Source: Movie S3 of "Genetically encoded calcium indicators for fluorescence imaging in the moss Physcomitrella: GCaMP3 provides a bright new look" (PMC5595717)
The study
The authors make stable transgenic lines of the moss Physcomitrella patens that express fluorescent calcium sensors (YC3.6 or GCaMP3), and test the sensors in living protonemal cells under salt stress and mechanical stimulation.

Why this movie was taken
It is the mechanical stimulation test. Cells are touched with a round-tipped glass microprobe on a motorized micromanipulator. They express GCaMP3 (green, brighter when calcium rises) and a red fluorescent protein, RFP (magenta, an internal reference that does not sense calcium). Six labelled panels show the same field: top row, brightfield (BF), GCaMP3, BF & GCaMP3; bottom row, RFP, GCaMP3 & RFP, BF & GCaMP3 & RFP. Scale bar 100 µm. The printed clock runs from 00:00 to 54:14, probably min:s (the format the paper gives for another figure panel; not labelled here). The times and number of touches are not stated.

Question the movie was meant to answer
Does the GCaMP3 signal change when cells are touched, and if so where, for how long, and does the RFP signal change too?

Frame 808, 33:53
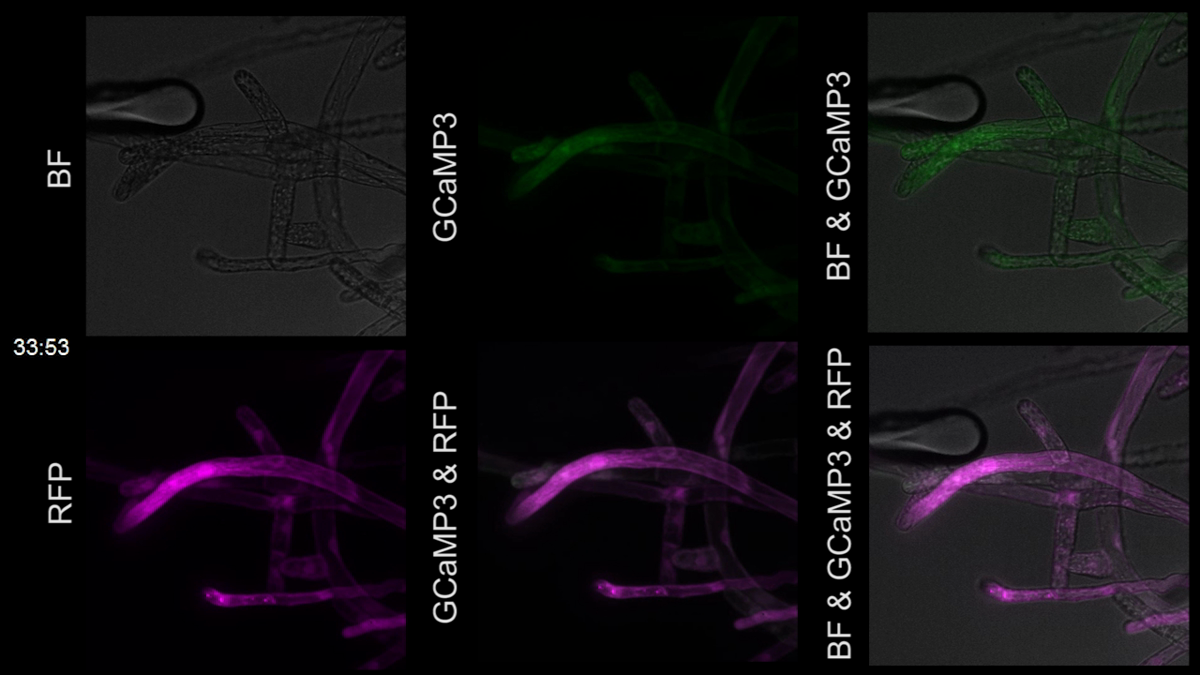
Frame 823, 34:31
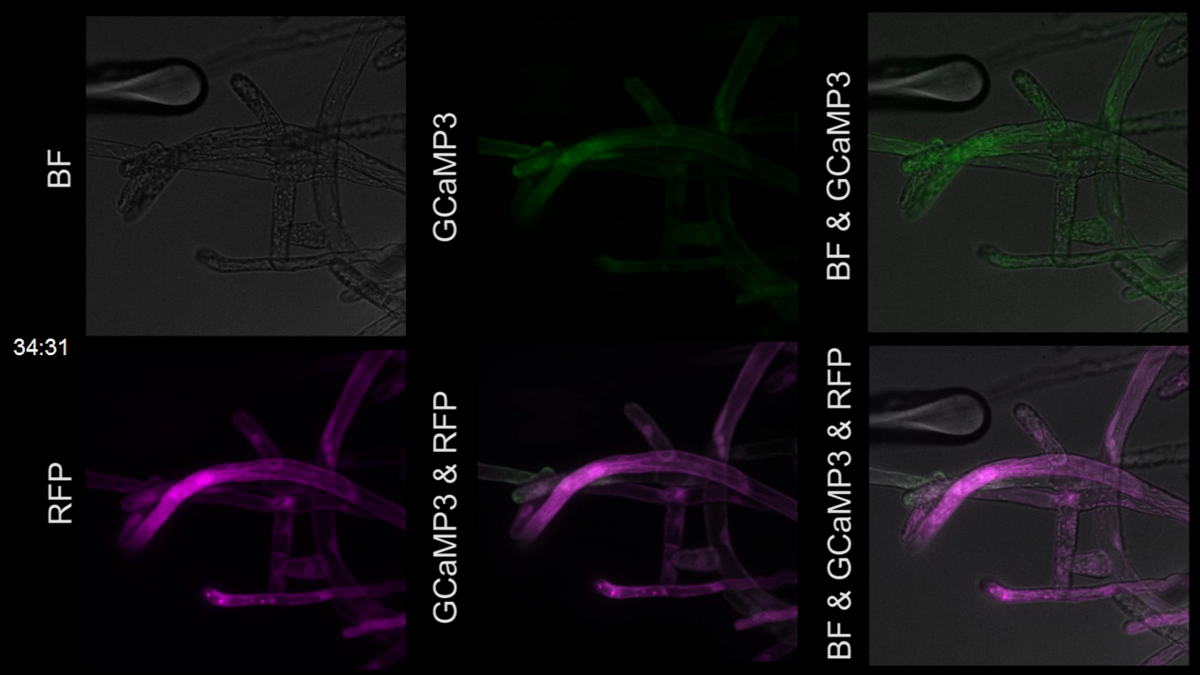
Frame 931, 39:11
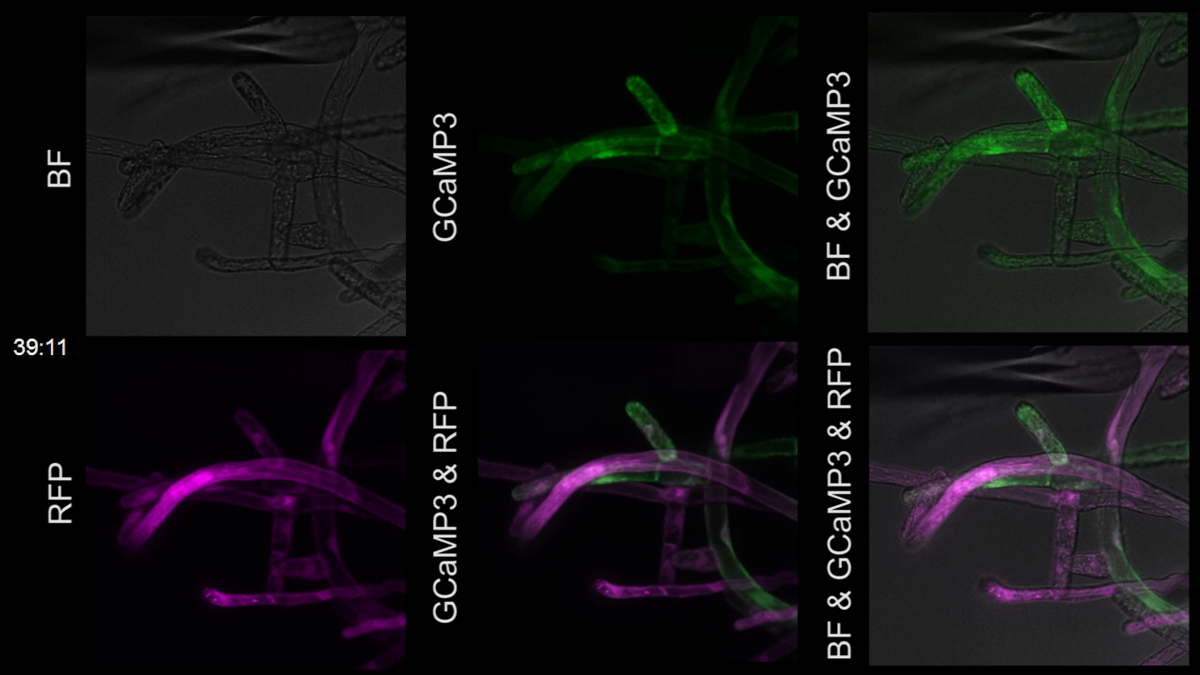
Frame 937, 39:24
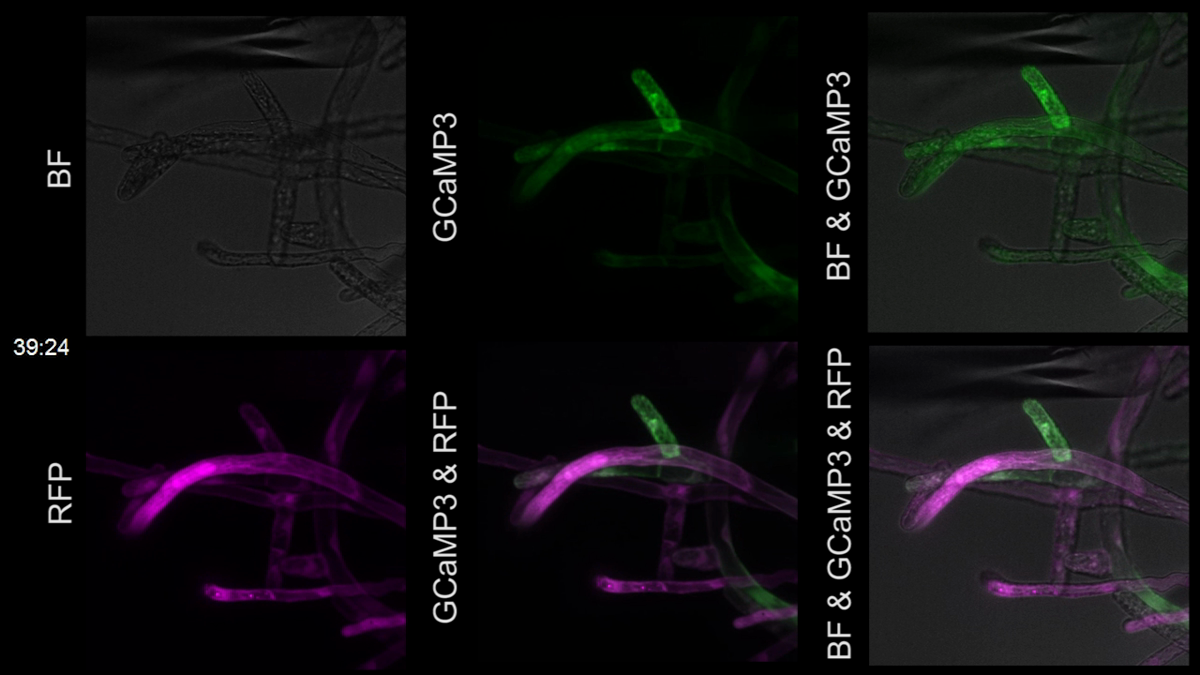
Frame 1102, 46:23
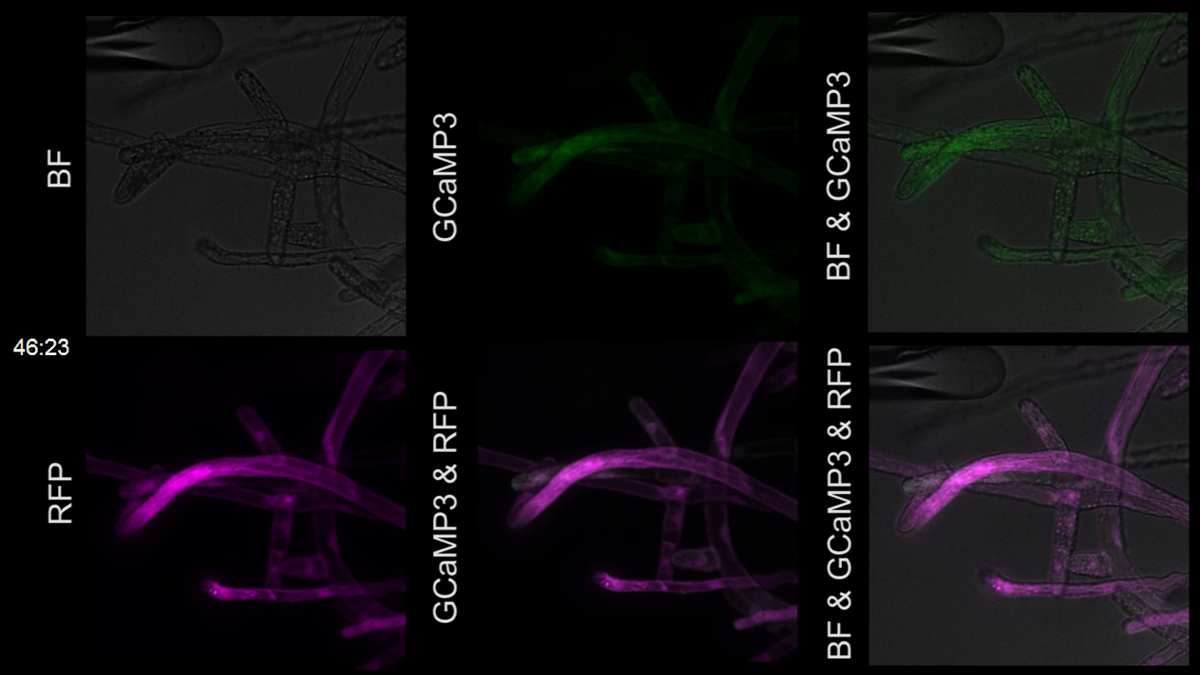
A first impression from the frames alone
A roughly ten-minute episode recruits many filaments one after another, then large rises stop. Seen: the tall filament rises (36:20), then the curving filament below it together with a filament crossing behind and the RFP-poor cell (by 38:33), the upright branch (38:58 to 39:24), the lower curving filament (39:11 to 39:24), the second arching cell (40:02), the tall filament again (42:15), the opposite filament and downward branch (42:22 to 43:12), and the lowest cell beneath the arch (44:04). Most are untouched at the time, and lags are tens of seconds. No comparable episode follows up to 54:14. Inference: a slow relay between cells or a diffusible signal after repeated probing, or force passed through contacts. A chance cluster is possible.

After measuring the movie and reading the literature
Calcium rises in still moss cells after probing
In one movie of a moss tangle prodded with a glass probe, calcium rose at 15 places over about eight minutes, and at 12 of those places the nearest tissue had not measurably moved in the minute before; whether the prodding caused this is untested.

Two tests this claim needs could not be run: an unprobed control of the same plant, and a repeat of the episode. Everything below is one plant in one movie.

The observation is real. Between about 36 and 44 min, GCaMP3 rose about two- to five-fold in most of the moss filaments in view, with RFP within 15% except where tissue moved. At the peak, 36% of tissue pixels exceeded 1.5 times baseline. Inside filaments the rises travelled at 1-2 µm/s, and the tall filament carried one upward and, about five minutes later, one downward.

Were the cells untouched? The probe was pushing the upright branch from frame 829 to 919 and reached the tall filament at 937. Yet in the minute before, the nearest tissue had moved 0.2 pixel or less for 12 of 15 onsets; three (RFP-poor cell, branch, arch) had moved. Seven of 15 onsets came after frame 958, with the probe parked and no patch moving more than 0.16 pixel. Unseen movement in depth remains possible.

The claim that large rises then stop is correct but confounded, because probing stopped too. Nor was the episode alone: of 37 peaks in 13 regions, 10 fell in 24-35 min and 17 in 35-45.7 min, with none before the first touch or after 45.7 min.

Against a network relay: onset lags were unrelated to distance (rho -0.04, p 0.60), successive onsets were no closer than chance (p 0.56), and no tested origin ordered them. Against a firm link to probing: 28 of 37 peaks lay within 1 min of movement (p 0.014) and 36 within 3 min (p 0.019), but the 2- and 5-min windows gave 0.06 and 0.11, and none survives correction for four windows. One region peaked seven times from 25 min on, like an oscillator. Movies S2 and S1, without a probe, show smaller rises before any treatment, and S2 shows a late cluster.

My reading is a temporary rise in excitability after disturbance (0.45), with spontaneous activity of recently mounted tissue close behind (0.35).

The source paper plots a single touch near 14 min and calls the response 'locally confined'; it does not mention this episode. Slow moss waves and higher activity in recently loaded colonies are known (PMC12944216), as are delayed waves starting away from a peroxide stimulus (PMC10434737). What is left as new is their coincidence with, and continuation after, local touch.

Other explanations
1. Spontaneous activity of recently mounted tissue (0.35). For: S1 and S2 rises without a probe; published short-adapted moss gives about 3 spontaneous waves per 30 min; one region fires repeatedly from 25 min. Against: 0 of 37 peaks at 0-3 and 45.7-54.3 min; area here 36% versus 5.7% in S2.
2. Force passed through contacts (0.15 as the main cause). For: 3 of 15 onsets (RFP-poor cell, branch, arch) follow movement of their own patch; the whole field shifts at frame 937. Against: 12 of 15 do not; the curving and crossing filaments start at frame 907, before the 4.4 px branch shift at 913. Movement in z or below 0.2 px is not excluded, and the probe was touching the branch.
3. Diffusible signal (0.2, can combine with the main reading). For: separate filaments, lags of tens of seconds. Against: no distance order, no visible lysis.
4. Relay across the network (0.1). For: waves run along filaments; branch-to-arch sequence 39:11 to 40:42 looks continuous. Against: Mantel rho -0.04, p 0.60; consecutive step 86 versus 84 µm by chance, p 0.56; no tested origin gives a significant order. 15 onsets without 3D connections make this a weak test.
5. Artefact of focus, bleaching or display (below 0.03): RFP is flat through most rises.
Probabilities overlap.

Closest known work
Nearest, opened: PMC12944216 (passages), GCaMP6f moss protonema. Same: about 60 s waves travelling within and between adjacent cells, cells not directly synchronised, and more spontaneous waves in recently loaded colonies (3.1 ± 2.6 per 30 min), with brief mechanical perturbation offered as a possible factor. Differs: chitin and flow, no local touch. What is left as new: the coincidence with local probing, and rises continuing after it.
Opened: PMC10434737 (passages), GCaMP3 moss. Same: delayed, slow cell-to-cell waves that may start away from the stimulus and run both ways. Differs: hydrogen peroxide; 5.2-5.5 µm/s versus 1-2 here.
Opened: PMC5595717 (source): local touch response only.
Not opened: Storti et al. 2018 (cited in PMC10434737); PMC13156700 (abstract only; touch calcium in Torenia stigma).

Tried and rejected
Artefact of focus, bleaching or gain: rejected by RFP. Distance order from branch tip, base or tall-filament contact, Mantel and consecutive-step tests: none found. Link to movement: suggestive, not robust. Whole-epoch wave speed mixed episodes, replaced by windowed fits. Pixel thresholds over 29-33 min gave false events at moving tips, so G/RFP regions were used; these omit the RFP-poor, left and under-arch cells. First S2 crop was partial, redone. My earlier idea that the branch push at frame 913 caused the curving-filament rise is dropped: the rise starts at 907. Not possible here: unprobed control of this plant, 3D tracing, flow or block tests.

